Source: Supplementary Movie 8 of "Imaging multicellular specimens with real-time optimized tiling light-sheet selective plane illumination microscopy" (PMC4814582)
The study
The authors build a light-sheet microscope in which a small, thin light sheet is moved quickly across several positions in each image plane, and try it on live C. elegans and zebrafish embryos.

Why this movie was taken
It is a test of live 3D imaging. A live C. elegans embryo (strain LP162, dissected and placed on a coated coverslip in water at 20 °C) carries GFP on its endogenous non-muscle myosin II (NMY-2). The linked figure describes the embryo as at the 4- to 6-cell stage. No treatment is mentioned. The four panels are 3D volume renderings of the same embryo from different directions, apparently two lengthwise (left) and two end-on (right). Colours appear to be a false-colour intensity scale, blue low to red high; there is one marker only. The light sheet was tiled at three positions. One stack every 8.5 s, 150 stacks, clock 0 to 1266.5 s. The scale bar's length is not given for this movie.

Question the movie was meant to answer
Where is myosin II in the cells of the early embryo, how does its distribution change over time, and can it be followed in 3D?

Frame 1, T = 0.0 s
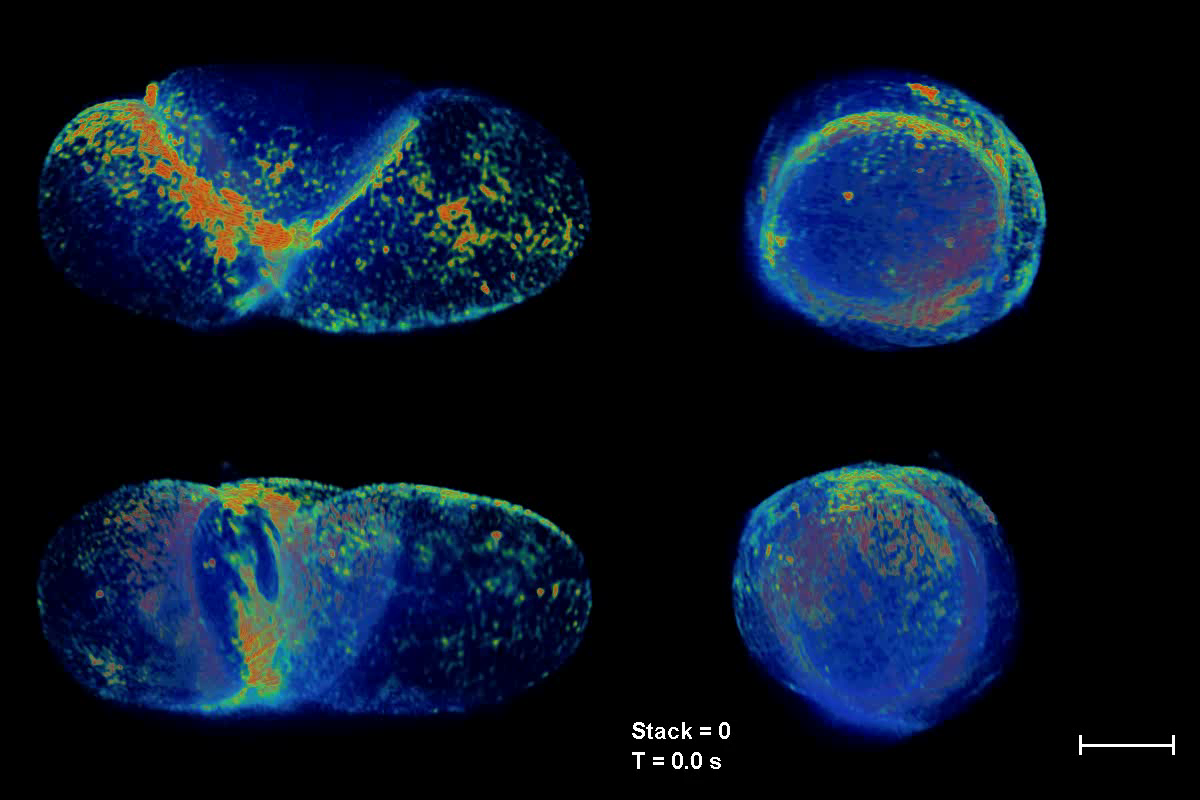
This is an early C. elegans embryo whose few large blastomeres are packed inside an eggshell. Each cell has a thin actomyosin cortex beneath its membrane, where NMY-2 motors pull on actin filaments. In this species, Rho signalling gathers myosin into contractile rings for cytokinesis and into pulsing cortical foci, and the resulting tension and flows shape and reposition the cells. GFP on endogenous NMY-2 reports where this motor accumulates, though not force directly. The recording tests whether its redistribution can be followed in 3D, every 8.5 s, through the fast early divisions.

At the start, the anterior cell is in mid-cytokinesis. NMY-2 forms a broad, patchy belt between the anterior end and a wedge-shaped part beside it, and the end-on view shows this belt as a ring still open across roughly three-quarters of the embryo's width. The cell is therefore probably AB, not yet split into ABa and ABp. The wedge's other boundary carries only a thinner myosin line and shows no ring of its own, so the large opposite cell, covered in scattered foci, is probably P1, not yet divided. That is the end of the two-cell stage, a little earlier than the 4- to 6-cell stage the figure describes. Later divisions should settle these identities.

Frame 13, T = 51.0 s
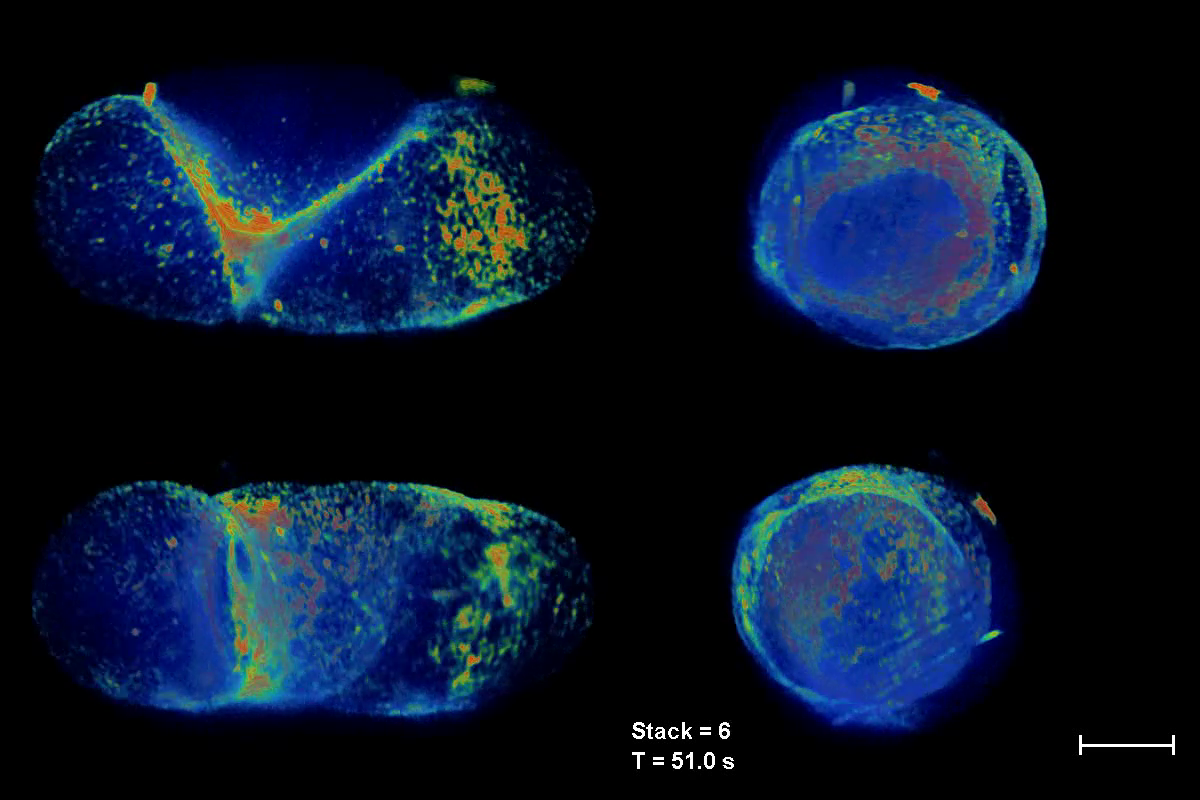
The posterior cell, probably P1, now seems to be preparing to divide. Its scattered cortical NMY-2 foci gather stack by stack, first into a patchy cluster and then into a belt across the cell, while the cortex on either side dims. That is the pattern expected when Rho activation at the spindle equator recruits myosin to a future cleavage furrow. The belt lies nearer the outer end, fitting P1's known unequal division into EMS and a smaller P2. No clear furrow has formed, so a large cortical pulse remains possible.

At the anterior end, AB's contractile ring keeps closing. The patches between the prospective ABa and ABp condense into a narrow line at the surface, the opening seen end-on narrows to roughly four-fifths of its starting width, and a sheet of NMY-2 is left outside the shrinking edge. ABa's free cortex loses most of its foci, as flow into the furrow and local disassembly would explain. AB is therefore still constricting while P1 is only gathering its belt, which fits P1's known slightly later division.

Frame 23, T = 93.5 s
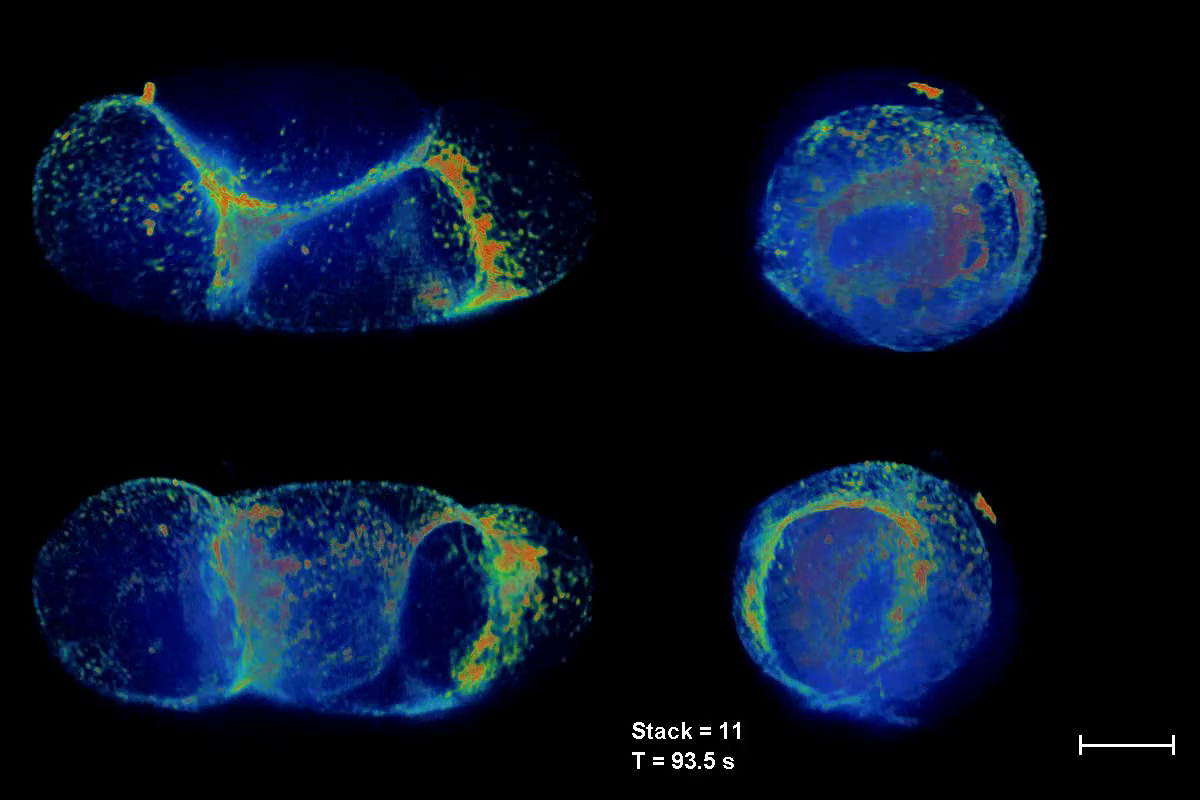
The posterior cell has now begun cytokinesis, which settles the earlier doubt: this is a contractile ring, not a cortical pulse. NMY-2 foci first merge within the belt. From about 76 s the belt narrows and the surface beside it starts to indent, and by 93.5 s a continuous arc crosses the cell from ABp's posterior edge to the outer surface. The motor is probably sliding equatorial actin into aligned bundles, and flow probably carries foci inward from both sides. The anterior side has largely cleared, while many foci remain on the posterior side. The arc marks out a larger EMS beneath ABp and a smaller posterior P2, supporting the P1 identity. The ring is still wide open.

Meanwhile AB's ring closes to about half the width it had at 0 s, and it closes unevenly: its free dorsal edge has moved in about three times as far as its edge beside P1. In other work, AB's uneven closure requires contact with P1 (PMC10709429). NMY-2 thins along the ABa–ABp contact as the ring passes inward. The point where ABa, ABp and P1 meet shifts toward ABp, lengthening the ABa–P1 contact and blunting ABp's wedge; rounding of the dividing P1 or falling tension at the AB contact could explain this.

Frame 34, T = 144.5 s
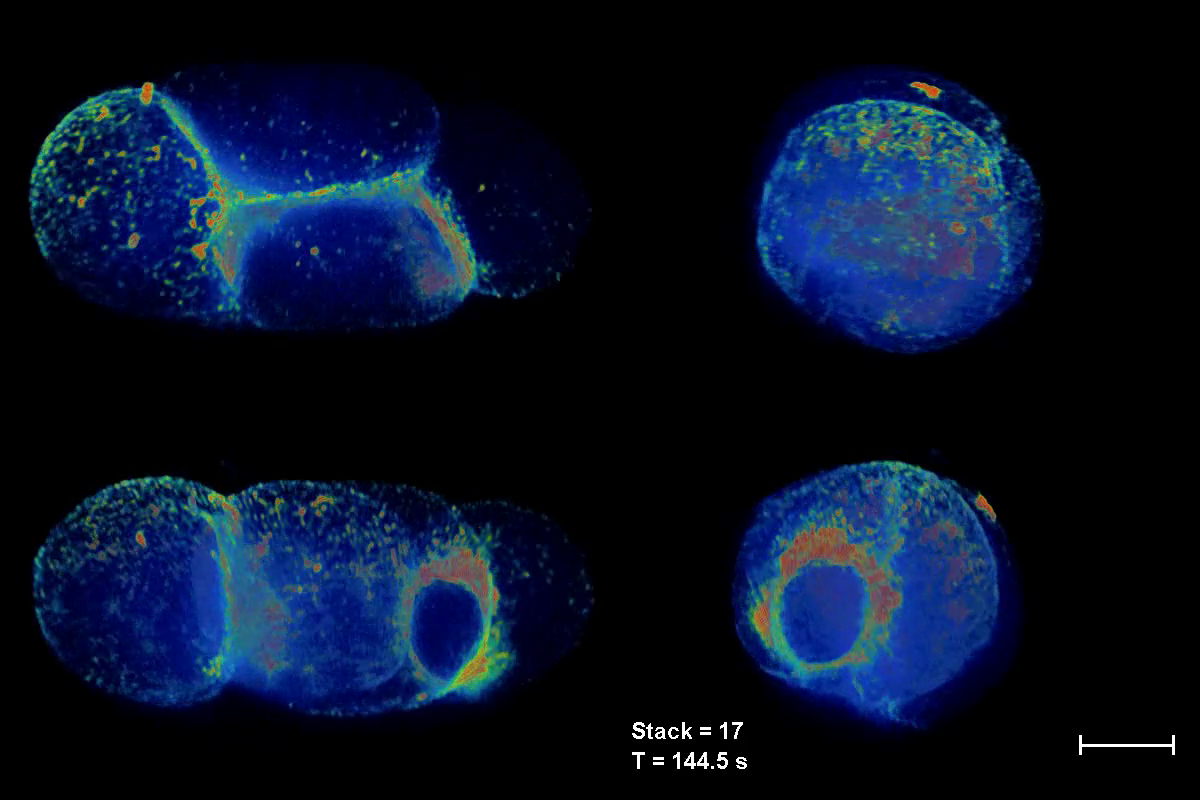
P1 is now well into cytokinesis. Its contractile ring has shrunk to roughly two-thirds of its earlier width in about 50 s, at a fairly steady pace, and the outer surface is deeply notched between EMS and P2. The ring closes unevenly: the side with the thickest NMY-2 moves in furthest. Uneven closure is known from the one-cell embryo and probably reflects unequal motor recruitment or neighbour contact. NMY-2 also remains as a broad, patchy sheet behind the advancing edge, probably on the new EMS–P2 membrane. P2's outer cortex loses nearly all its foci, as flow into the furrow and local disassembly would explain.

Deeper inside, AB's ring finishes closing: its opening dwindles and is no longer visible by about 140 s, completing ABa and ABp. In ABa, cortical foci then return, brighter and larger near its neighbours, suggesting that cortical contractility resumes as division ends. EMS meanwhile flattens its contact with ABp, so ABp loses its wedge point; pressure from the constricting cell inside the rigid shell, or relaxing tension at that contact, could do this.

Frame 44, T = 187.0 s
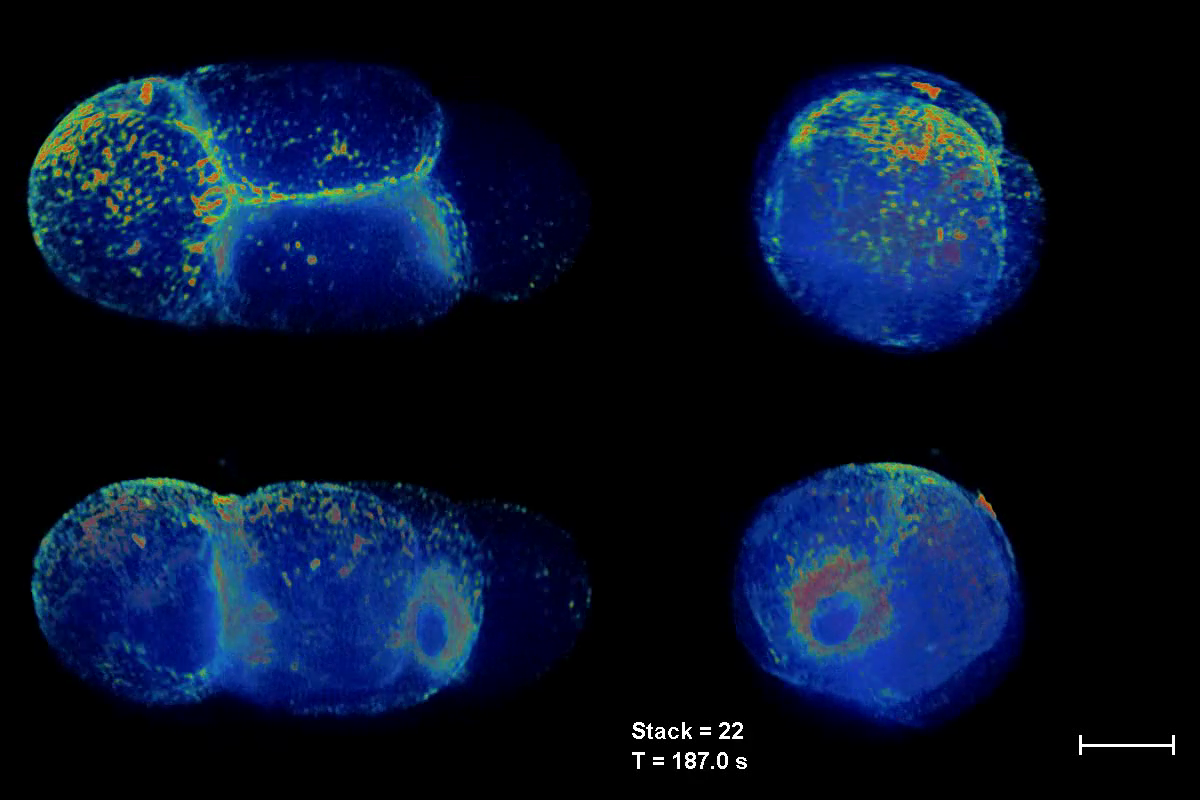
P1's cytokinesis is nearing closure: the ring opening has fallen to a little over half its width, shrinking fairly steadily. The dense NMY-2 bundle that hugged the outer surface fades by about 178 s, and a complete collar now surrounds a small opening inside the embryo. Membrane has therefore ingressed on all sides, although the side that began thicker still carries the broadest NMY-2 sheet. Its weaker signal probably reflects motor leaving as the ring shrinks, with greater imaging depth perhaps contributing.

ABa's cortex becomes more contractile as its foci brighten, enlarge and partly fuse, crowding along its outer side and near its neighbours. Its straight, myosin-lined contact with ABp becomes broken and curved, probably because ABa is rounding or bulging against ABp. ABp gains smaller foci, whereas EMS and P2 stay sparse on their free surfaces. This difference may reflect AB's polarity-inherited share of myosin, since P1 and its daughters are known to carry less cortical NMY-2 (PMC8484649), or simply AB's earlier exit from division; later frames can distinguish these.

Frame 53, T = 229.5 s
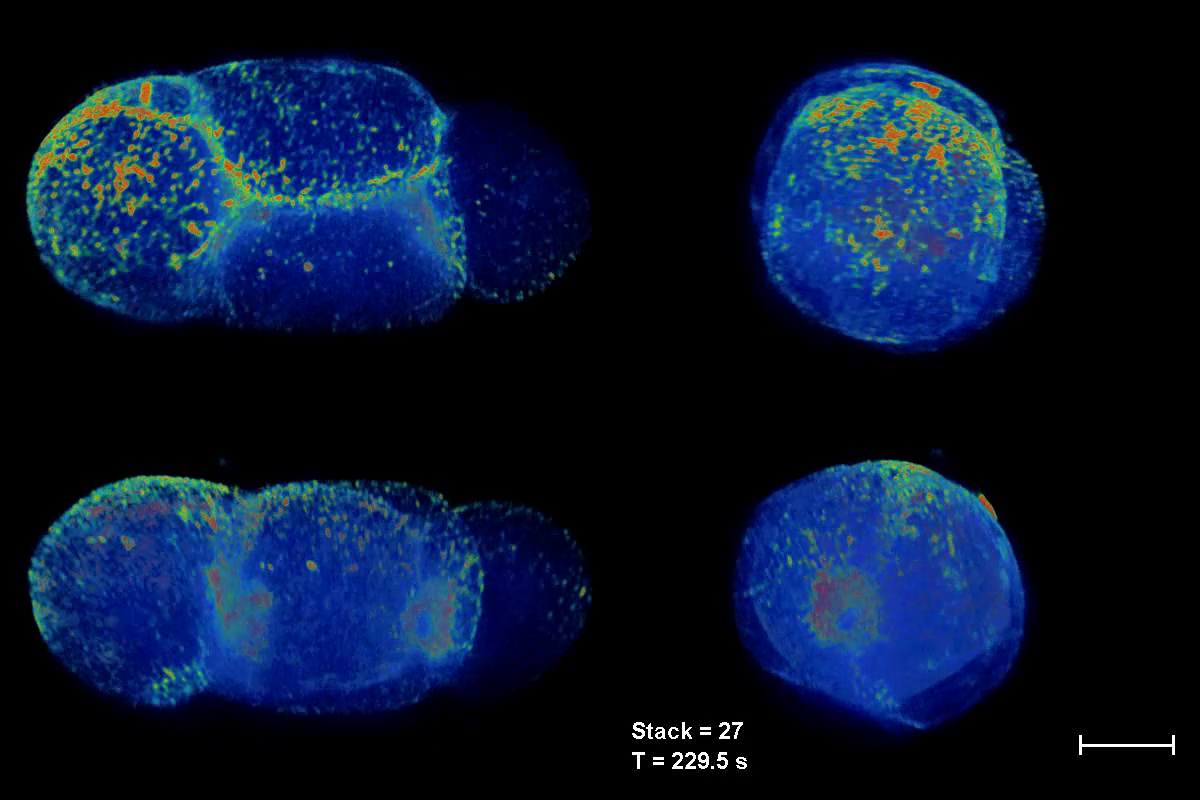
P1's contractile ring is close to sealing EMS from P2 but has not visibly finished. Its opening shrinks to roughly half its width or less, while NMY-2 in the collar weakens and becomes more diffuse. A shrinking ring probably sheds motor as its circumference falls, leaving some on the new membrane behind it.

The two AB daughters now both have active cortices. ABp fills with many small foci, and a bright cluster builds at its anterior corner, beside ABa and EMS, by 212–221 s, then partly breaks up by 229.5 s. That rise and fall fits pulsed Rho activation, with motors assembling and dispersing within tens of seconds. In ABa, foci line up along one margin, while a strip beside ABp and EMS clears, probably through local flow or disassembly. The myosin line between ABp and EMS becomes beaded.

EMS stays sparse, which still fits either inherited myosin or cell-cycle timing. Neither readily explains why ABa remains brighter than its sister ABp.

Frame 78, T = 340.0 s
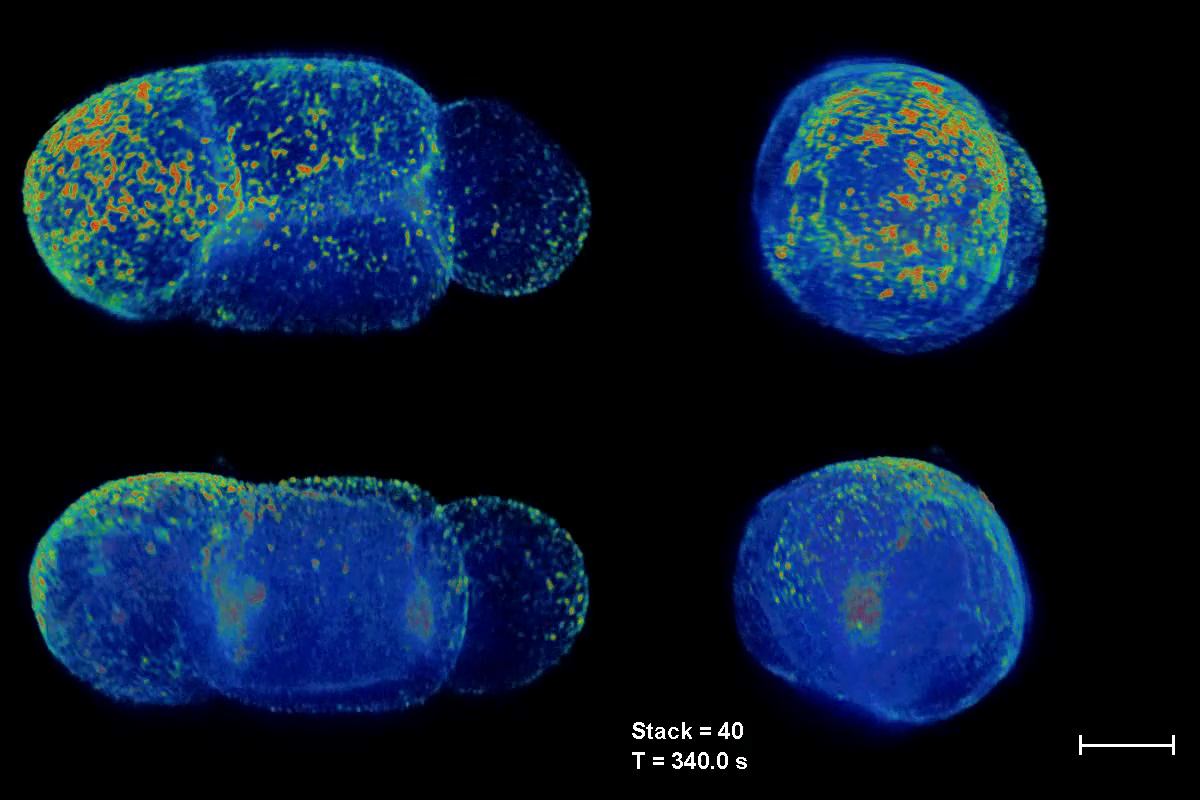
P1's division is ending: the small opening in the collar between EMS and P2 is no longer visible by about 247 s, roughly 105 s after AB's ring closed, and NMY-2 there shrinks into a compact patch. The ring has probably closed onto the midbody, although this label cannot show whether the membranes have separated.

Both daughters then rebuild their cortex. P2 regains foci, mostly at its outer end, from about 263 s, and EMS follows from about 300 s, mainly toward ABp and P2. The AB daughters also recovered soon after dividing, so this supports cell-cycle timing as the cause of the earlier sparseness. EMS and P2 remain dimmer than ABa, so inherited myosin may still contribute.

In ABa, the row of foci along one margin breaks up by about 263 s, and large, partly fused foci spread across the cortex. ABp's foci also enlarge and move away from the EMS contact, whose beaded line fades to a diffuse band. Myosin is probably being redistributed from contacts to the free, pulsing cortex by local turnover or flow.

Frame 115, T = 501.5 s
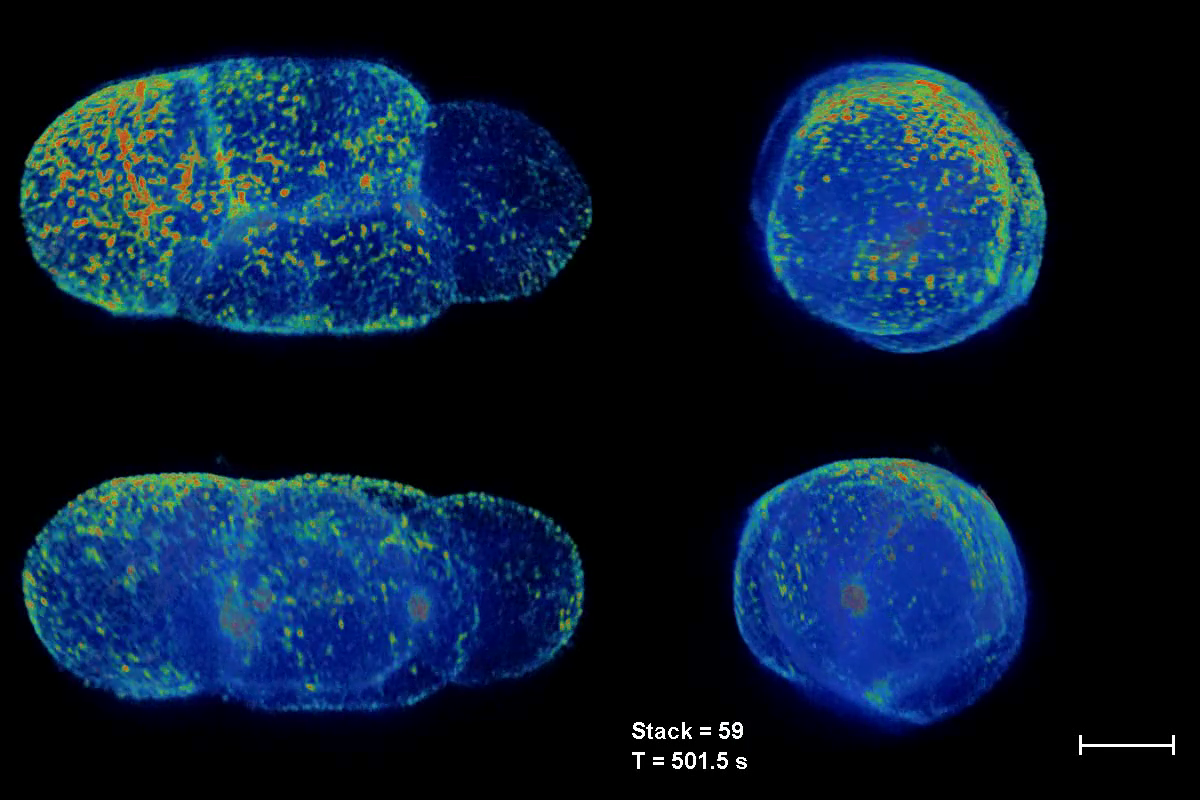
The embryo is between divisions: all four cells keep their outlines, no new furrow forms, and cortical myosin is in a pulsing state. EMS continues its recovery, and by 450 s foci spread across its surface at nearly ABp's density, with an outer-edge patch that brightens and then weakens. Its sister P2 stays sparse despite being born at the same time, so cell-cycle timing alone now looks insufficient; unequal inheritance or regulation of contractility probably contributes.

In ABa, clusters gather and disperse within tens of seconds, consistent with repeated Rho pulses. The anterior pole loses its large clusters by about 425 s, and by 501.5 s foci form rough rows nearer ABp. This could be directed flow or early furrow recruitment; nothing indents yet.

P2 flattens against ABp and their contact straightens, probably through post-division softening and adhesion. P2–ABp contact is known to carry Notch signalling, which this label cannot report. Compact deposits deep at the contacts persist, probably midbody remnants.

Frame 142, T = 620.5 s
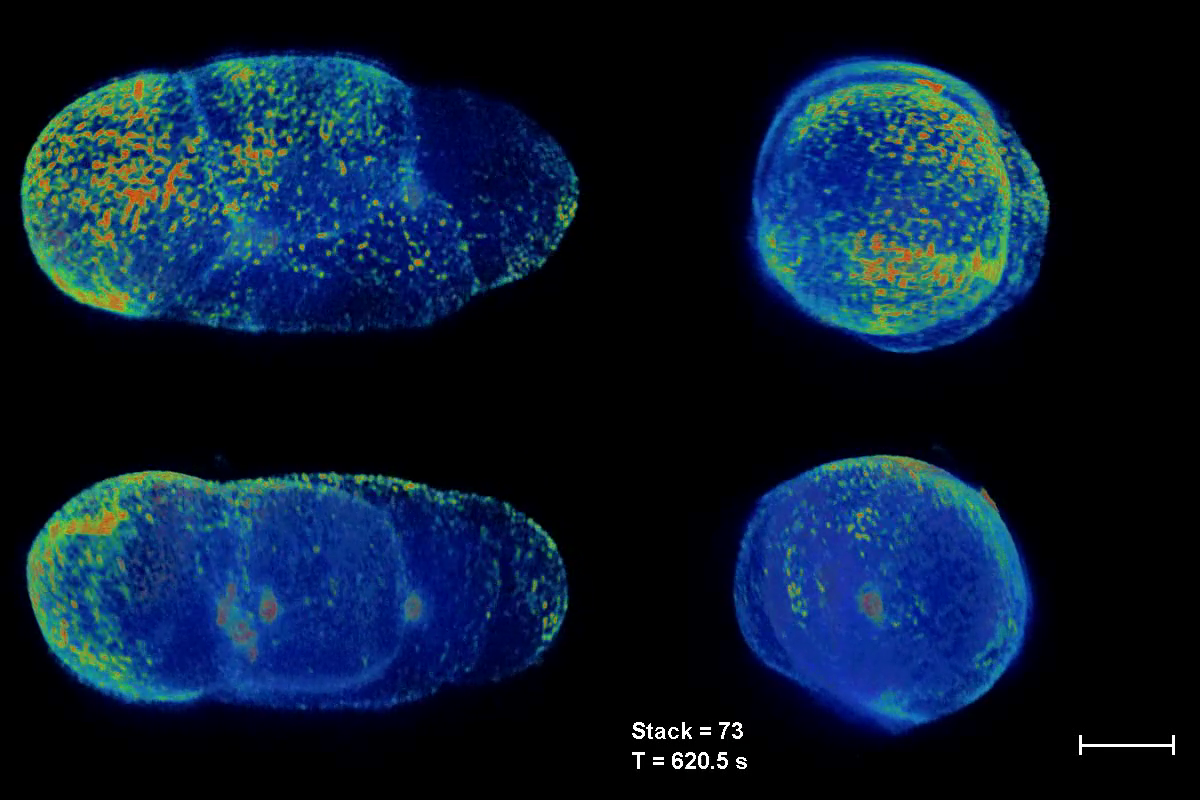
All four cells remain between cytokineses, but EMS is polarizing its cortical myosin. Foci thin across EMS's broad outer face, which is nearly clear by 595 s, while others remain toward ABp and P2. One curved cluster appears at 544 s and disperses by 561 s, like a single pulse. The sustained clearing probably reflects local disassembly or flow toward the neighbours.

In ABa, the earlier rows reorganize into a changing mesh without any indentation, weakening the early-furrow reading. A separate dense patch forms by 561 s on another part of the anterior cortex and extends into a short band by 620.5 s. It outlasts the usual pulses, so flow or sustained Rho activity may be gathering it; it could also precede division.

The EMS–P2 notch becomes shallower as their outer margin extends toward the posterior pole, probably because adhesion spreads the contact and cortical tension falls. P2's foci strengthen mainly at that pole. The compact deep deposits persist, still fitting midbody remnants.

